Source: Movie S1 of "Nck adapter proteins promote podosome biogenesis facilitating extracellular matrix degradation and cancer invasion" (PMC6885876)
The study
The authors change the levels of the adaptor proteins Nck1 and Nck2 in cultured endothelial, fibroblast and cancer cells. They examine podosomes (small actin-rich adhesive structures that can degrade extracellular matrix), matrix degradation and cell invasion.

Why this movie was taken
To follow the tagged Nck proteins over time in a living human umbilical vein endothelial cell (HUVEC) on fibronectin-coated glass. The text describes these cells as normal, but a related figure heading says Src-transformed, so this is unsure. Left panel: TIRF image, showing only the region next to the glass; Nck1-YFP green, Nck2-mCherry red, overlap yellow. Right panel: surface plot, apparently of fluorescence intensity (height and colour, 0 to 255) across the image; the channel plotted is not stated. One frame every 15 s; printed clock 00:00:15 to 01:16:30 (h:min:s). No scale bar.

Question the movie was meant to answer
Where are the two Nck proteins at the cell's lower surface, and how do the structures they label behave over time?

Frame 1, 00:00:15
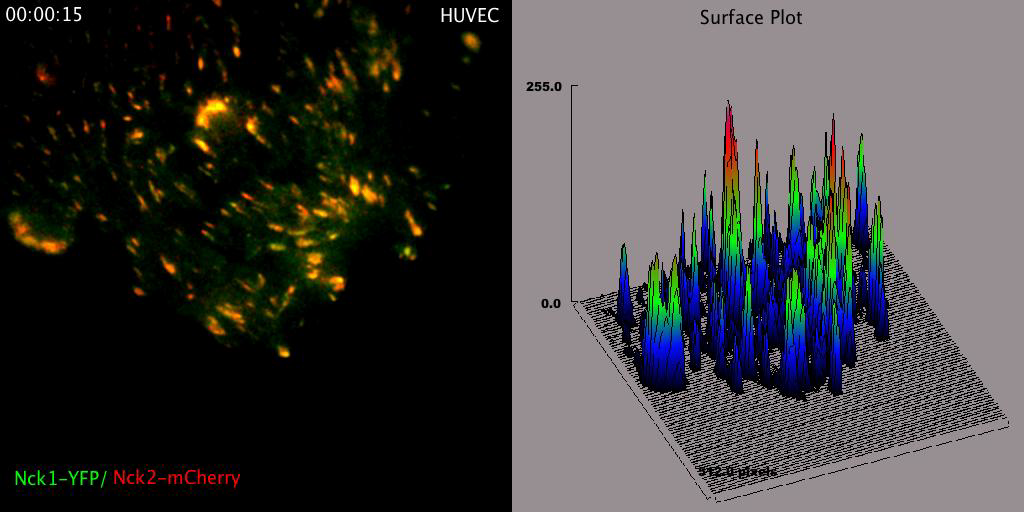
This endothelial cell grips fibronectin through integrin-based adhesions on its lower membrane, and the movie asks where two related adaptors, Nck1 and Nck2, sit in that machinery and how long they stay. From other work, each Nck uses its SH2 domain to dock on phosphotyrosines made by kinases such as Src and FAK, and its three SH3 domains to bring in actin regulators, including N-WASP–WIP and PAK. Nck can therefore link adhesion signalling to branched actin assembly, which podosomes need to form their cores.

At the start, the cell already holds both proteins in many discrete, mostly elongated patches, crowded toward the lower cell margin and often lying roughly parallel to their neighbours. That shape and alignment suggest focal adhesions under actomyosin tension. Most patches contain both adaptors, though the proportion varies; Nck1 also gives a faint haze between them, probably a cytosolic or membrane-associated pool near the glass.

Two curved assemblies look different: an intense crescent inside the adhesive area, probably matching one of the tallest peaks in the plot, and a broader arc at a separate edge. They could be partial podosome rosettes or clustered adhesions. Without an actin or matrix-degradation marker, and with only one time point, their identity and turnover remain open.

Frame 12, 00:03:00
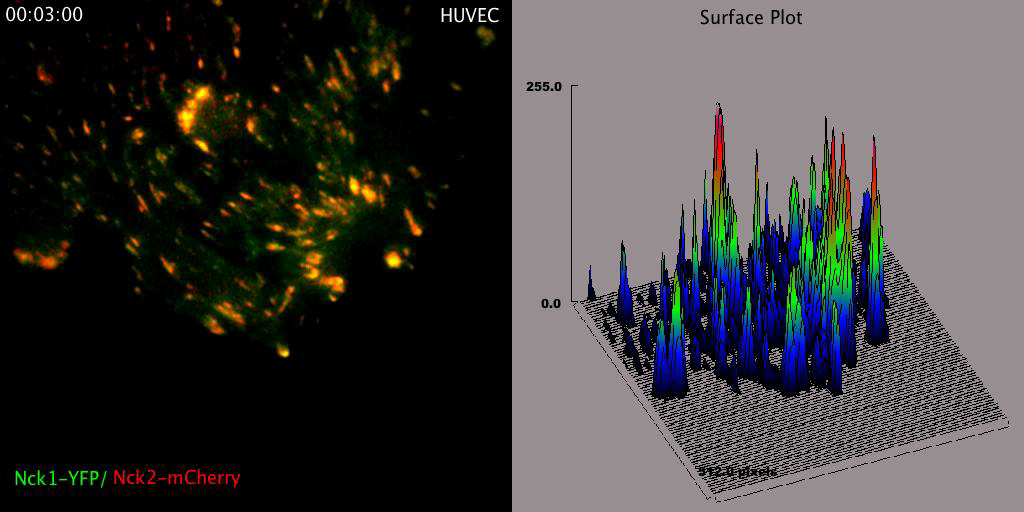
The cell's Nck assemblies are now splitting into two behaviours. Most elongated patches hold position and shape for nearly three minutes, as expected of anchored focal adhesions, while the curved assemblies remodel within tens of seconds. The inner crescent keeps both adaptors but moves outward on one flank, away from the hazy area it partly encloses, as its original upper arc dims. That pattern suggests Nck joins at the outer side and leaves behind it, rather than a fixed plaque sliding. In other work, podosome rosettes expand this way, so a rosette-like structure becomes more plausible, though still unproven without an actin marker.

The separate edge arc shrinks and breaks into clumps, with Nck1 apparently fading more than Nck2. At the opposite margin, a weak spot gives way to a diffuse patch by about 1:15, which condenses into a bright focus containing both adaptors; a rising peak in the plot probably matches it. Assembly and loss are therefore local, perhaps reflecting local phosphotyrosine signalling, although TIRF cannot separate disassembly from membrane lifting.

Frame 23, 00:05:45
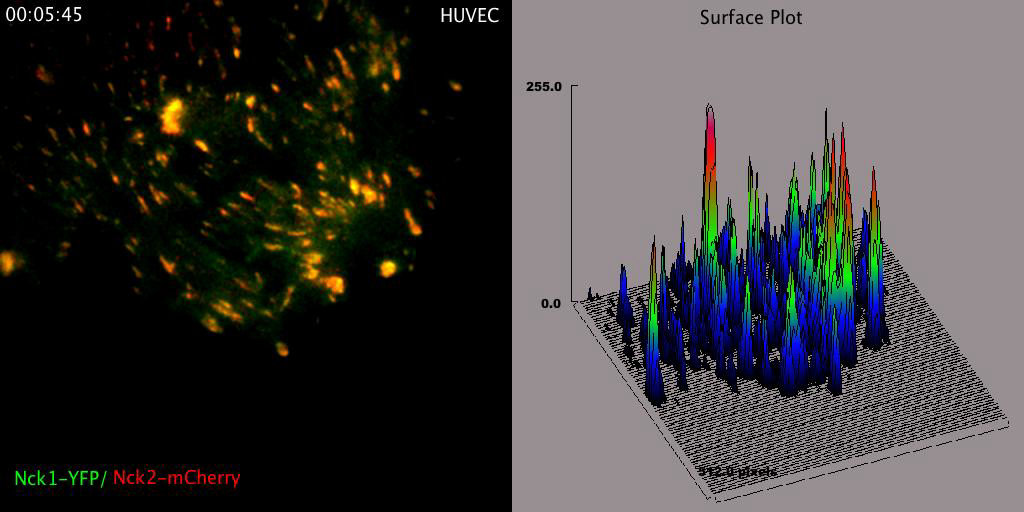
The two mobile assemblies are consolidating by losing Nck on one side while keeping or gaining it on the other. The inner crescent's upper arm fades by about 4:00; the surviving focus then broadens into a compact block, still containing both adaptors and edging outward from the hazy area. At the separate edge, one end of the broken arc strengthens as the other dims, leaving a brief Nck1-richer remnant around 4:45. The surviving clump travels outward to the limit of the imaged field. This revises my earlier note: the arc was being redistributed, not simply dismantled, and its surviving end regained Nck1.

Such turnover fits local renewal of phosphotyrosine docking sites and branched actin, as in other podosome assemblies, but sliding of intact clusters could also contribute. The bright focus at the opposite margin is mobile too: it keeps its size but creeps steadily along the cell edge. Meanwhile most elongated patches remain anchored, arguing against whole-cell drift or a global signalling change.

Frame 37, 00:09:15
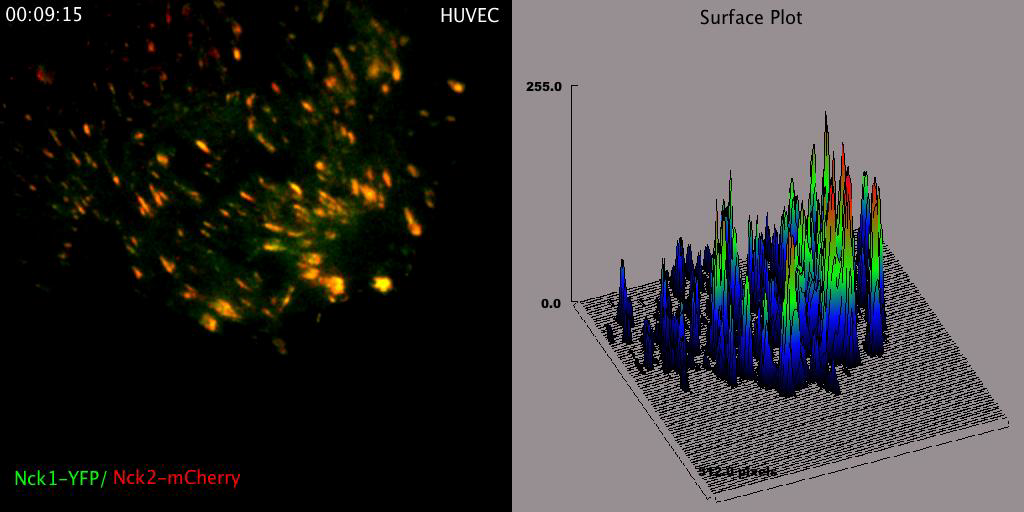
The cell is now dismantling its inner rosette-like assembly. The compact block holds until about 6:15, then shrinks inward from its edges to a small focus by 7:30, breaks into weak fragments at 8:00 and is gone by 8:45, as its tall peak collapses. Both adaptors leave on nearly the same schedule, with the last fragments looking slightly richer in Nck2. Neighbouring patches and the nearby Nck1 haze persist, so bleaching or broad membrane lifting is unlikely; local dephosphorylation or loss of branched actin probably removes Nck's docking sites. In view for just over eight minutes, this assembly was probably much shorter-lived than podosome rosettes in Src-transformed fibroblasts, whose median life was about 200 minutes (PMC5765046), so the rosette label needs care.

The clump at the field's limit also vanishes by about 7:00, through either disassembly or exit. Meanwhile the focus at the opposite margin dips around 6:15, recovers by 7:00 and keeps creeping along the cell edge with both adaptors, while a few elongated patches near the lost assembly strengthen. Focal adhesions are therefore not entirely static, but any transfer of Nck to them is a guess.

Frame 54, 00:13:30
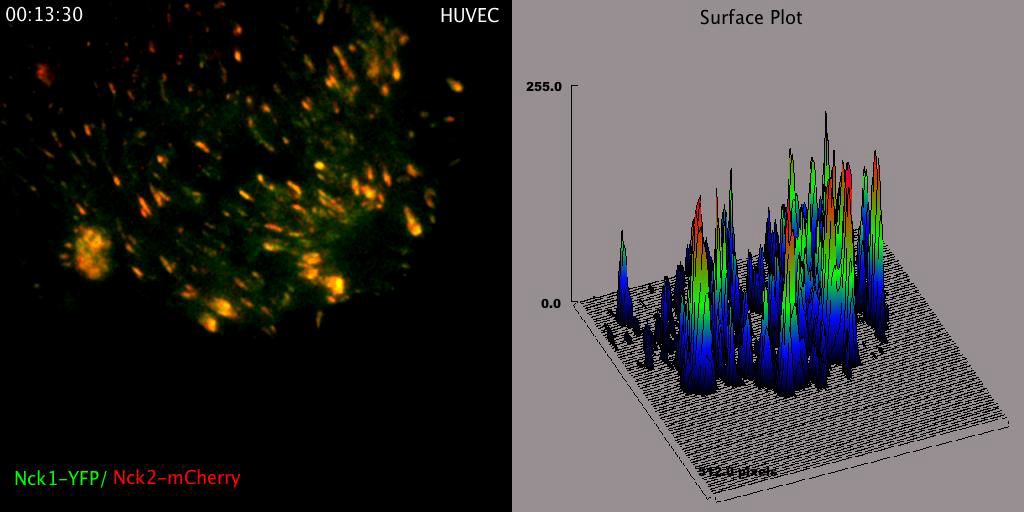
The cell is now building a new Nck-rich assembly near its side margin while dismantling the focus at the opposite margin. At the new site, a small cluster is clear by 12:00. It spreads and brightens into a broad, mottled patch by 13:30, as a new tall peak rises in the plot. Both adaptors build up together at this time resolution, suggesting shared docking sites. The grainy, fairly filled patch resembles the podosome clusters that, in other cells, can open into rosettes. Local Src-family signalling probably creates phosphotyrosines that recruit Nck and N-WASP-driven actin. Membrane settling onto the glass could contribute, but would not by itself explain such strong accumulation of both proteins.

The opposite focus shrinks from about 10:00 and is gone by 12:45, looking Nck1-rich near the end, unlike the earlier assembly's Nck2-richer remnants. So neither adaptor consistently leaves last. Most elongated adhesions persist, supporting separate local turnover, though the close timing of loss and gain does not show that Nck moved between sites.

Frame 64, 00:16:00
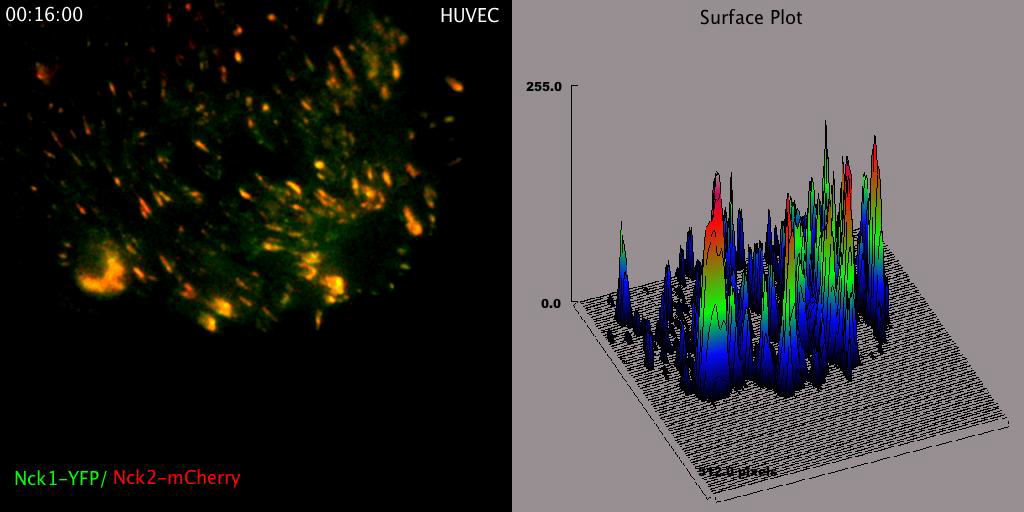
The cell's new Nck assembly is opening from a filled cluster into a ring and then a crescent, the sequence predicted earlier for a podosome cluster becoming a rosette. Dim gaps appear within the patch by 14:00 and join into a partial ring over the next minute. By 15:15 it forms a thick C, and by 16:00 the upper arm has faded, leaving a bright crescent that has shifted along the cell margin. Both adaptors remain in the bright band, and its peak in the plot stays tall.

The assembly is still recruiting while it hollows: it widens by about a third and gains roughly half again in total Nck by 15:00, then gives up about a quarter of that by 16:00. Growth, central clearing and one-sided loss therefore overlap. Probably actin-nucleating sites renew along the leading rim while phosphotyrosine docking sites are lost behind it, where only weak haze remains. The first crescent partly enclosed a similar haze, suggesting a repeated programme. Local membrane lifting could add to the clearing. Most neighbouring elongated adhesions hold still, so this remodelling is confined to the assembly.

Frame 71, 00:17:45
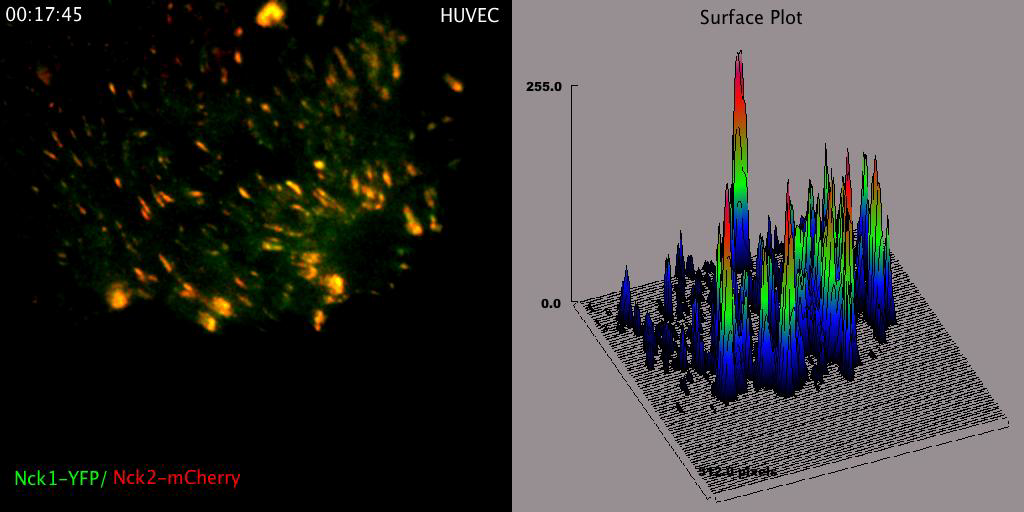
The cell is now shrinking its side-margin rosette-like assembly while accumulating Nck at another site, along the upper side of the imaged area. The crescent loses its outer arm first, flattens into a short bar by 16:15 and becomes a compact focus by 16:30, displaced further along the margin. Its Nck roughly halves over that half minute, and the focus then keeps shrinking and dimming through 17:45, still with both adaptors. The first crescent also contracted to a block before disappearing, which strengthens the idea of a repeated programme: one-sided loss of Nck docking sites, then decline of the surviving sector.

The new focus, only a faint speck at 16:00, brightens abruptly by 16:15 and widens into a lobed patch by 17:15, as its peak becomes the tallest in the plot. Both adaptors rise together, probably recruited by a burst of local phosphotyrosine signalling and actin assembly, although membrane settling could contribute. Most elongated adhesions remain in place, so turnover is still local.

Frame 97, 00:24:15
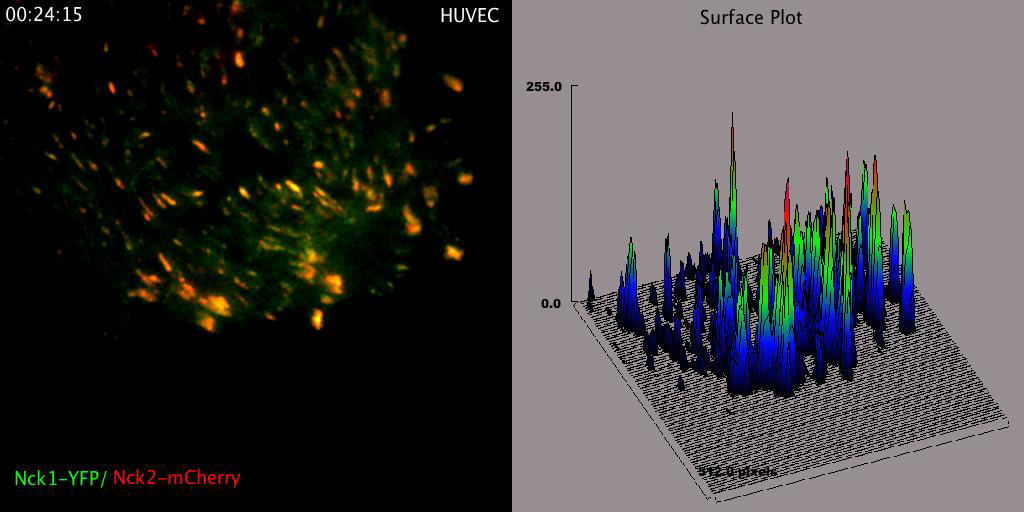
The cell now takes its upper assembly, the newest one, through the same programme as before, the clearest repeat so far. The lobed patch hollows into a C by 18:45, widens by 20:00 with two tall peaks, then loses one arm by 21:00. The surviving sector shifts sideways and dwindles to weak fragments by 24:15, about eight minutes after it appeared. Nck1 and Nck2 stay together throughout, so probably a wave of phosphotyrosine and actin renewal advances while docking sites are lost behind it; part of the ring may lie beyond the field.

The side-margin focus was not simply declining, as I suggested: it dims by 18:45, rebuilds slightly outward by 20:00, then disappears by about 23:15. Surviving docking sites can apparently re-nucleate.

At the opposite flank, a compact two-adaptor patch strengthens while advancing outward, and another appears nearby, perhaps marking local edge protrusion. Most elongated adhesions stay anchored.

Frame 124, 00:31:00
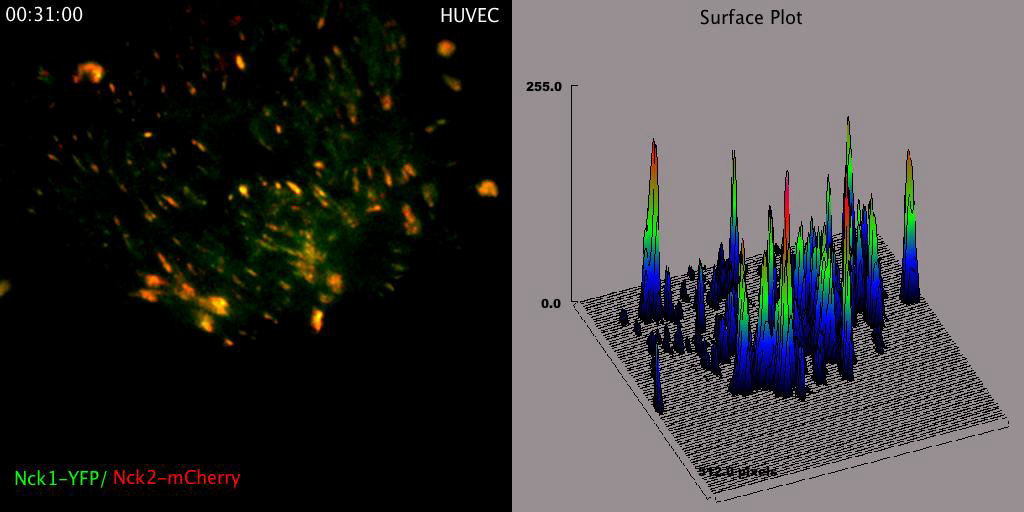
The cell now runs several Nck assemblies at its periphery at once, each on its own timetable. At the flank, the patch I saw advancing keeps both adaptors until about 26:00, then vanishes within a minute, Nck1-richer at the end. Its newer neighbour takes over the outward travel: it broadens by 26:30, brightens through 28:45, shrinks by 29:45 and re-expands by 31:00, still advancing. These patches move or vanish while nearby elongated adhesions hold still, so the edge protrusion I suggested is less convincing than podosome-like turnover, with docking sites and branched actin probably renewing on the outer side.

Across the cell, old fragments fade before a new focus forms beside them by 27:15, raises a tall peak by 28:45 and widens into a notched, curved patch by 31:00. That repeats early hollowing, though a full ring is not seen. Another compact patch grows above the travelling one from 28:45, and a spot appears at the field's edge.

Both adaptors are present throughout, and their ratio in the anchored adhesions barely changes, so there is no sign that YFP is fading faster than mCherry.

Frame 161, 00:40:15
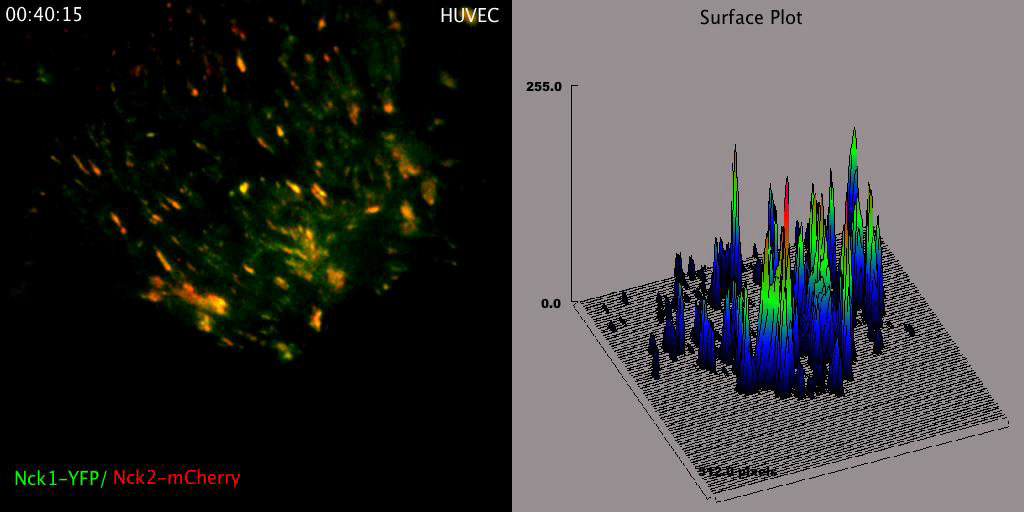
The cell is now clearing its large peripheral assemblies while Nck gathers in broader patches along the adhesive area's flank. The notched upper patch opens into an arch by 32:30, loses one arm by 34:00, contracts to a focus by 35:45 and is gone by 37:15. It therefore completes the hollowing I could not confirm, within about ten minutes of first appearing. The travelling flank patch shrinks outward and is lost by about 35:00. Its upper neighbour lasts longer, moving outward as it dims, while the field-edge spot fades.

From about 37:15, two-adaptor patches broaden on the inner flank, and a small Nck1-richer patch appears at the lower tip by 38:45. Renewed local phosphotyrosine signalling probably drives this, but no ring has formed, so they could be growing adhesions or membrane settling. Most elongated adhesions persist, some lengthening slightly. The tip patch starts with clearly more Nck1 relative to Nck2 than the anchored adhesions have, so the adaptor mix varies between sites; across the adhesions the balance tilts slightly toward Nck1, which could reflect mCherry bleaching.

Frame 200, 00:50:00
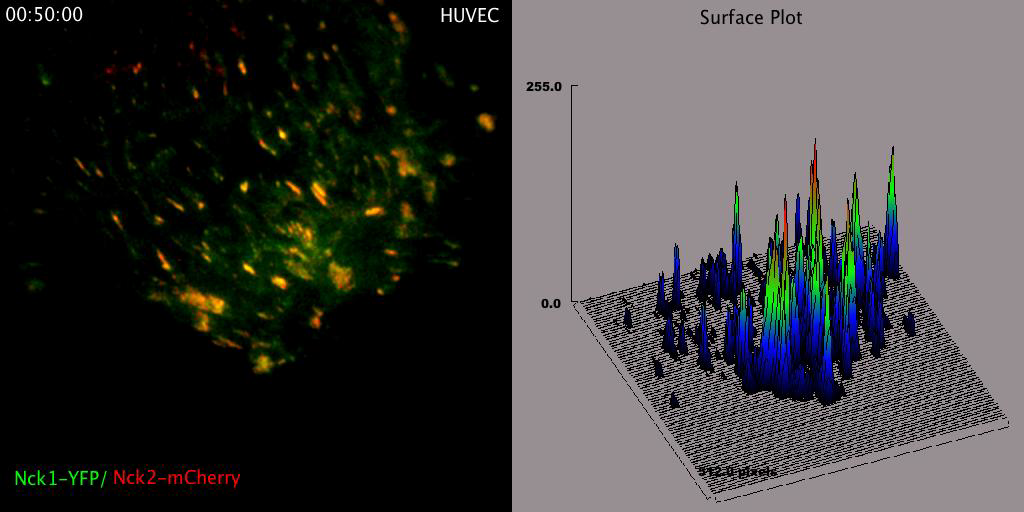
The cell now spends almost ten minutes without an obvious ring, keeping most Nck in anchored adhesions while starting a new assembly at its periphery. The flank patches I left open stay broad but never hollow; one keeps its place while its neighbours dim by about 48:15. That favours slowly changing adhesions over rosettes, though membrane settling remains possible.

Several elongated adhesions deeper in the cell strengthen with both adaptors, and one probably matches a rising central peak. Perhaps sustained tension or FAK–Src signalling adds docking sites there.

Beyond the flank, a faint two-adaptor focus present from about 44:00 becomes a bright patch by 46:45 and one of the tallest peaks by 48:15, then persists. This speed resembles the earlier podosome-like assemblies, but hollowing has not followed.

The small tip patch gains Nck2 and then weakens by 45:15; a brighter two-adaptor patch stands just beside it by 46:45, suggesting local re-nucleation.

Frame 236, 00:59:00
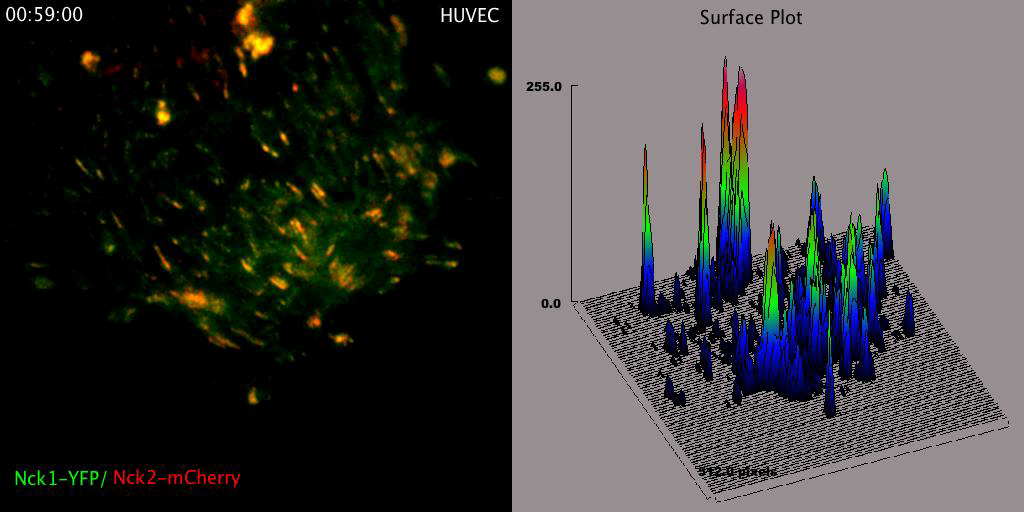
The cell has ended its quiet spell and is running the ring programme again at its upper side. A two-adaptor focus there is bright by 53:00, opens into a C by 54:30 and widens into a tall-peaked crescent by 56:00. By 59:00 this has broken into two clumps, the lower one swollen, so Nck is again being redistributed unevenly around the arc. Two more compact foci, one small at 57:30 and the other barely discernible, are bright by 59:00. Perhaps Src-family signalling has risen across this region, though each site still keeps its own timing.

The tip patch, which I called local re-nucleation, keeps travelling outward beyond the visible adhesions before shrinking at 59:00, so directional, podosome-like turnover now fits better. The outer flank focus also moves outward and disappears at the limit of the imaged field by 57:30, so it may simply have left view. A neighbour, faint at 50:00 and clear by 51:30, follows without hollowing.

Most elongated adhesions remain anchored; several central ones weaken, but whether they release Nck to the new sites is unknown.

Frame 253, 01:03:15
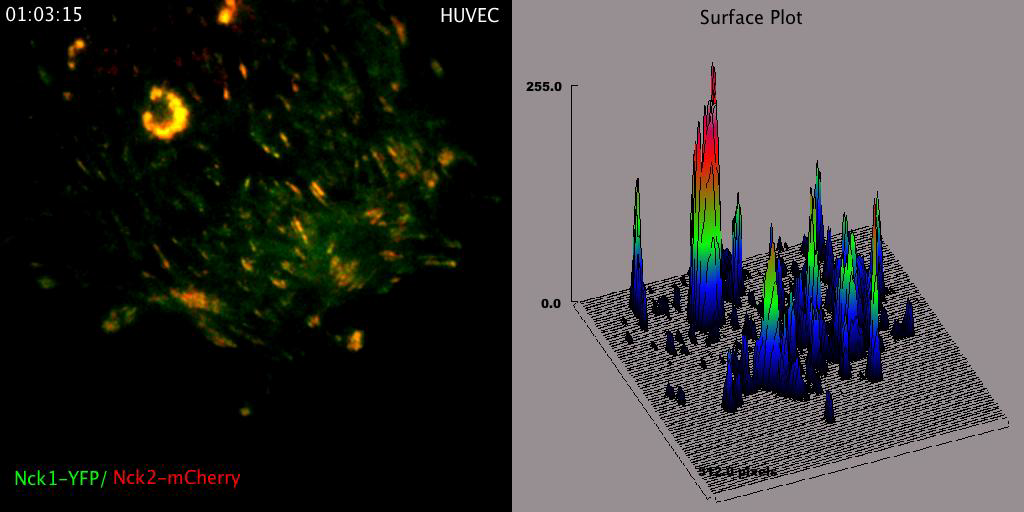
The cell now builds its clearest rosette-like ring so far from the compact focus inside its upper margin. This focus swells until a dim centre appears by 1:00:30, opens into a C by 1:01:15, and becomes a lumpy, nearly closed ring by 1:03:15, with both adaptors throughout and the tallest peak cluster in the plot. The side-margin assembly widened by only about a third before failing, whereas this ring grows roughly threefold in width while its centre empties. New docking sites and branched actin probably form along the outer rim as older ones are lost inside, as in expanding podosome rosettes; the persistent gap marks a sector that recruits or retains less Nck.

A neighbouring focus opens into a small C by 1:00:30 but fragments by about 1:01:45, so hollowing does not guarantee a large ring. The earlier upper crescent loses its lower clump but keeps its upper one, and the tip patch dwindles. Near the tip, another two-adaptor patch brightens and advances outward. Most elongated adhesions hold still.

